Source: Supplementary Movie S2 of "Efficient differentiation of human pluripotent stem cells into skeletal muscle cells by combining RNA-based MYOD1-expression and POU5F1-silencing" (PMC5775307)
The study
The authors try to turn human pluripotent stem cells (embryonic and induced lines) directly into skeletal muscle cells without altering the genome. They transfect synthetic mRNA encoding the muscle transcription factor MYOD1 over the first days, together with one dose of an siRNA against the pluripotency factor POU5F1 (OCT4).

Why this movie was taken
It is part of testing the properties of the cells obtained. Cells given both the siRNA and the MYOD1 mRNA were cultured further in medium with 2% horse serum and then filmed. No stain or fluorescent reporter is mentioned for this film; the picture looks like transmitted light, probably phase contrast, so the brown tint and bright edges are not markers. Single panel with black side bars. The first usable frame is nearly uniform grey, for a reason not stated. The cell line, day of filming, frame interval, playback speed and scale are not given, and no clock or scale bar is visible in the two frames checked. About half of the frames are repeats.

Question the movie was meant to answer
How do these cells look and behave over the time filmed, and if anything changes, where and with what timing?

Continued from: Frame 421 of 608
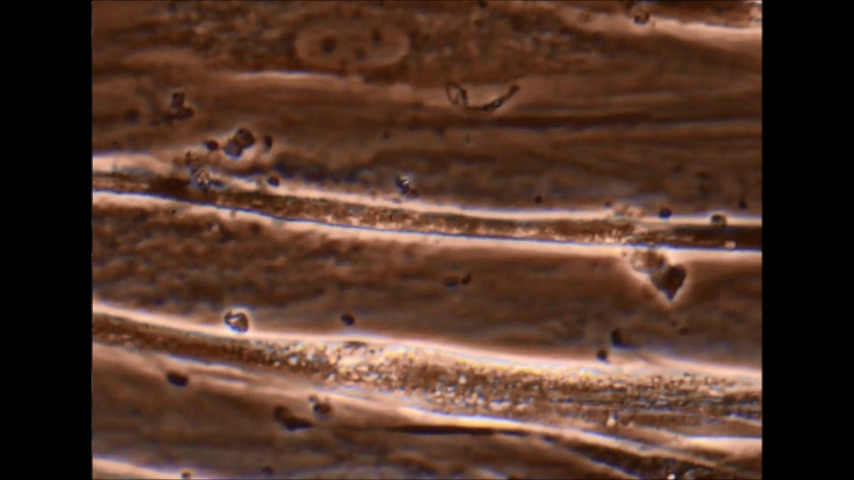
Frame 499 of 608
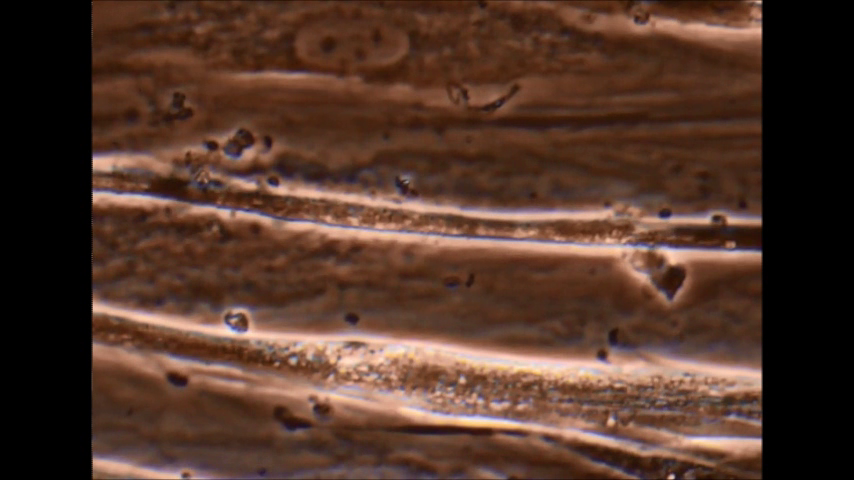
The upper fibre completes its sixth twitch and fires a seventh. The sixth is relaxed by about 40% of the interval, and the next starts near 70%, only 64 frames after it, the shortest gap so far; at the end the fibre is still partly contracted and easing back. Gaps of 64 to 74 frames with nearly constant twitch size point to a loose rhythm, as a spontaneously firing membrane would give, while a strict electrical pacer would be steadier. Uneven recording could add to the spread. The lower fibre takes no part.

Loose particles move out of step with the beat. The dark speck above the upper fibre edges toward it early on, then steps back and ends slightly farther away and fainter, so it may also move up and down through the focal plane. Between the fibres, the pivoting particle swings upright and tips back again while its neighbour stays put, consistent with tethering at one end. A rounded body above the lower fibre, which had already been wandering slightly, shifts along it in the second half, but the fibre's granules do not follow.

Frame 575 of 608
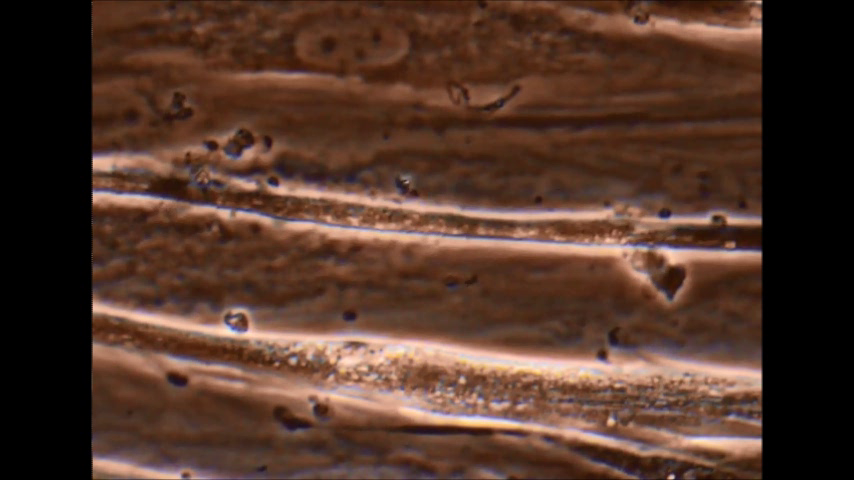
The upper fibre relaxes from its seventh twitch within the first quarter, rests for about half the interval, and contracts an eighth time near three-quarters through, 78 frames after the seventh. The interval ends with the fibre still largely contracted. The eighth twitch is within about a tenth of the first in size and has the same direction, so the fibre's store of calcium and energy and its grip on its attachments seem to hold up over the film. The lower fibre, the flat cell's nucleus and its nucleoli do not move with it. The lower fibre may lack working excitation–contraction coupling or sarcomeres, or may simply not be firing.

The dark speck above the upper fibre reverses again, moving toward the fibre and slightly along it in the first half, then staying close. Between the fibres, the pivoting particle tips gradually from upright to nearly flat beside its stationary neighbour, consistent with tethering at one end. The rounded body above the lower fibre shifts slightly away from it, without deforming it. None of these keeps time with the fibre's beat.

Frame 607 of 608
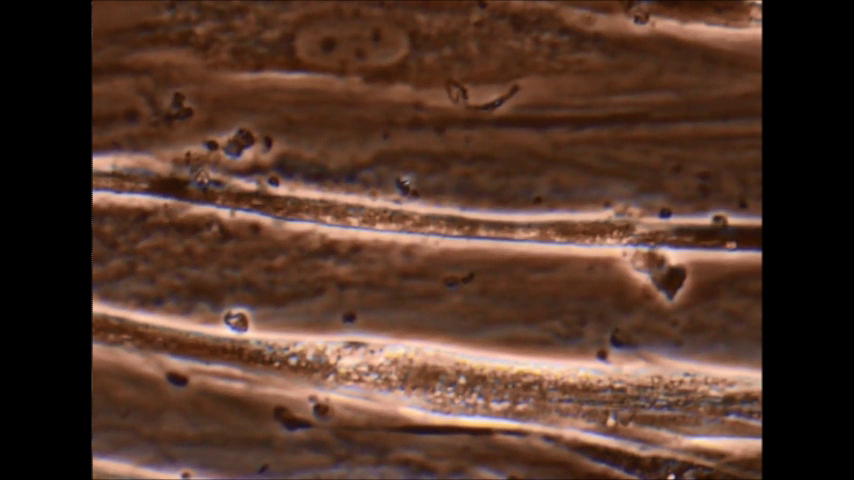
The upper fibre relaxes from its eighth twitch and ends the film at rest. It is half back within the first few frames and nine-tenths back by about 60% of the interval. The attached bodies return outward along it. The lower fibre's granules and the flat cell's nucleus and nucleoli are unchanged.

The loose particles still jitter on their own: the dark speck stays close to the upper fibre, the pivoting particle lifts slightly from nearly flat beside its stationary neighbour, and the rounded body above the lower fibre edges back toward it.

Across the film, one of two thick fibres beat eight times, with onsets 64 to 78 frames apart, each time shortening quickly, relaxing slowly and resting. Together with the long, aligned shape, that is strong evidence for a functioning contractile cell and fits a myotube, although fusion and sarcomeres were never resolved. Spontaneous contraction is known from other myotubes made from human pluripotent cells (PMC4672046, PMC5760720). Whether these beats were spontaneous or paced is not stated, and the lower fibre's ability to contract remains open.

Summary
Human pluripotent stem cells received synthetic MYOD1 mRNA, which should start the muscle programme, and an siRNA that should weaken POU5F1's hold on pluripotency. Both are transient, so lasting muscle identity requires the cells' own myogenic genes to take over; 2% horse serum usually favours this. Nothing in the film reports either molecule directly.

The cells are unreadable before frame 35. A band along the upper fibre builds up until about frame 25 and then stops; it matches that fibre's later relaxation, so it is probably the tail of a twitch. From frame 35 long cells share one axis: two thick fibres among flatter cells, one with a large oval nucleus. The upper fibre then twitches eight times, starting near frames 58, 131, 197, 264, 338, 412, 476 and 555. Each time its middle swings sideways by about a sixteenth of its width, material converges along it from both sides (about 0.5% shortening) and it thickens by about 1%. Most of the shift takes 2–6 frames and peaks after about 10–14; relaxation is half done about 22–26 frames after onset and nearly complete after about 36–44. The lower fibre and the nucleus do not move with it. Loose particles jitter independently.

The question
The movie answers it: these cells are long, aligned and fibre-like, and one of the two thick fibres contracts rhythmically. Onsets are 64–78 frames apart (mean 71), and the last twitch is within about a tenth of the first in size, so there is little fatigue. The bodies attached to the fibre ride with it, while the neighbours stay still, which excludes vibration or focus as the cause. The small, abrupt shift and slow return are easily missed when only widely spaced frames are compared. Contraction is strong evidence for working excitation and contractile machinery, and fits skeletal muscle; spontaneously contracting myotubes have been made from human pluripotent cells by other routes (PMC4672046, PMC5760720). Fusion and striations were not resolved, so the film alone does not prove the muscle type. No frame interval is given, so beat rate and twitch duration in seconds are unknown.

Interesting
Only one of two neighbouring fibres contracts. The silent lower fibre is packed with refractile granules, perhaps lipid droplets, lysosomes or stress vacuoles, so it may be less mature or less healthy; or it may simply not be firing. The difference in behaviour is clear; its cause is a guess. Calcium imaging with electrical or acetylcholine stimulation, plus lipid and viability dyes and myosin heavy chain staining, would test it.

The beat is rhythmic but not exact, varying by about 7%. Spontaneous membrane firing is my favoured guess; no stimulation is mentioned, but uneven recording or pacing cannot be excluded. Blocking sodium channels with tetrodotoxin, or acetylcholine receptors with curare, at a known frame rate would separate intrinsic firing from nerve-like input.

A flat cell beside the fibres keeps a large, pale nucleus with several dark nucleoli and never moves with the beat. It may be incompletely differentiated or of another lineage; I am confident of its shape, not its identity. Staining for POU5F1, myogenin, myosin heavy chain and a cell-cycle marker would help.

